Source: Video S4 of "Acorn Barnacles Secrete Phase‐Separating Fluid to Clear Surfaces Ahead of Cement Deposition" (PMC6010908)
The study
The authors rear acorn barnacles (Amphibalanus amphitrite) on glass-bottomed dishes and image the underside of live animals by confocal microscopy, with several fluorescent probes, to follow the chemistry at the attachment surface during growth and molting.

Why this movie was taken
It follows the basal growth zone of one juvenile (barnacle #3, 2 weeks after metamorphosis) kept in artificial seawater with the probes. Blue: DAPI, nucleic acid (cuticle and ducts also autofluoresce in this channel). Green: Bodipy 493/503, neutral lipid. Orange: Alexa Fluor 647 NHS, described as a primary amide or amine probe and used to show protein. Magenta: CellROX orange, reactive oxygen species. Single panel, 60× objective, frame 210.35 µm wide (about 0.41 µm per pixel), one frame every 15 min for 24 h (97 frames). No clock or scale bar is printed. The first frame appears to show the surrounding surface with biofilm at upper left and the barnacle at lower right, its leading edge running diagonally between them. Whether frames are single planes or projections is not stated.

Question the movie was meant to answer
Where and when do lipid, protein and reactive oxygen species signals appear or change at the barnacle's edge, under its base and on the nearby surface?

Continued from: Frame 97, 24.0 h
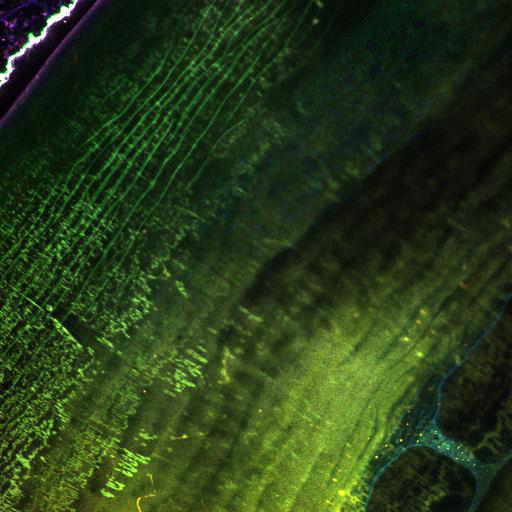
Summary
The barnacle widens its base by sliding cuticle outward behind a fluid secretion that reaches the biofilm first. Secretion appeared in separate stretches at 0–1.2 h, merged along the margin by 2.5 h, and by 2.8 h stood ahead of the cuticular lip across a clear strip. Lip and front then advanced together. The lip moved at 4–5 µm/h at first, 6–7 µm/h at 9–13 h, and only about 3 µm/h after 21 h, gaining about 120 µm in 24 h. The strip thinned from 5–8 to 2–3 µm by 14 h and then reopened. The front shortened filaments and erased clusters only on contact, then shed droplets that the lip later overran. Clearing is visible; killing or dissolution is not shown. Cuticle striations slid outward from 2.8 h onward past deposits that stayed fixed, probably as folds opened. A sharp-edged unstained patch formed at 4.5–5.2 h and was re-exposed unchanged at 12.2–14 h as striations slid off it. From about 9–11.5 h, Bodipy-positive deposits spread over newly covered glass. From 14.8 h the edge of a Bodipy- and NHS-poor zone near the ducts moved outward at about 6 µm/h, and much of it stopped by 22.5 h as growth slowed. No cuticle was shed.

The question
Partly answered. Lipid-associated signal is clearest: Bodipy contributes to the secretion front (0–2.8 h onward) and marks deposits on new glass (8.8–11.5 h, still present at 24.0 h). NHS-labelled protein appears mainly as threads and spots under the older base; threads stay fixed on the glass, while some spots ride outward with the striations (2.8–4.8 h). Its later fading is partly focal, and protein delivery to the rim is unresolved. CellROX marks biofilm throughout. It is strong at the lip and in the cleft at 2.8–4.0 h, falls to about a quarter at the lip by 8 h, and stays low with a slight rise at the end. Saturation hides the front's composition and the order of lipid, protein and ROS; focal drift and possible dye binding limit timing.

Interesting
1. The cuticle striations slide past fixed deposits, a fixed patch and a bonded droplet (2.8–24.0 h), then spread apart as growth slows. The base may expand by unfolding stored cuticle over a slippery layer. In another recording of this barnacle, spread lines slow and pause, then a new dense bundle replaces them, as a molt-linked supply of folds would predict. Sliding is nearly certain, unfolding likely. Test: track beads fixed to the glass and marks on the cuticle in z-stacks through a molt.

2. Lipid-rich deposits form several micrometres behind a smooth zone at the lip, many aligned with the advance. A thin film may break up as cuticle settles, perhaps from overrun droplets. The delay is fairly certain, the mechanism speculative. Test: interference reflection imaging of the gap, with unsaturated Bodipy and photobleached droplets.

3. The Bodipy- and NHS-poor zone has a coherent scalloped edge that travels outward with the base, largely stops by 22.5 h, and survives refocusing at 24.0 h. It may be the trailing border of a tissue or cuticle layer, perhaps separating before a molt. A real edge is likely, the molting link weak. Test: z-stacks with a membrane marker, followed through a molt.

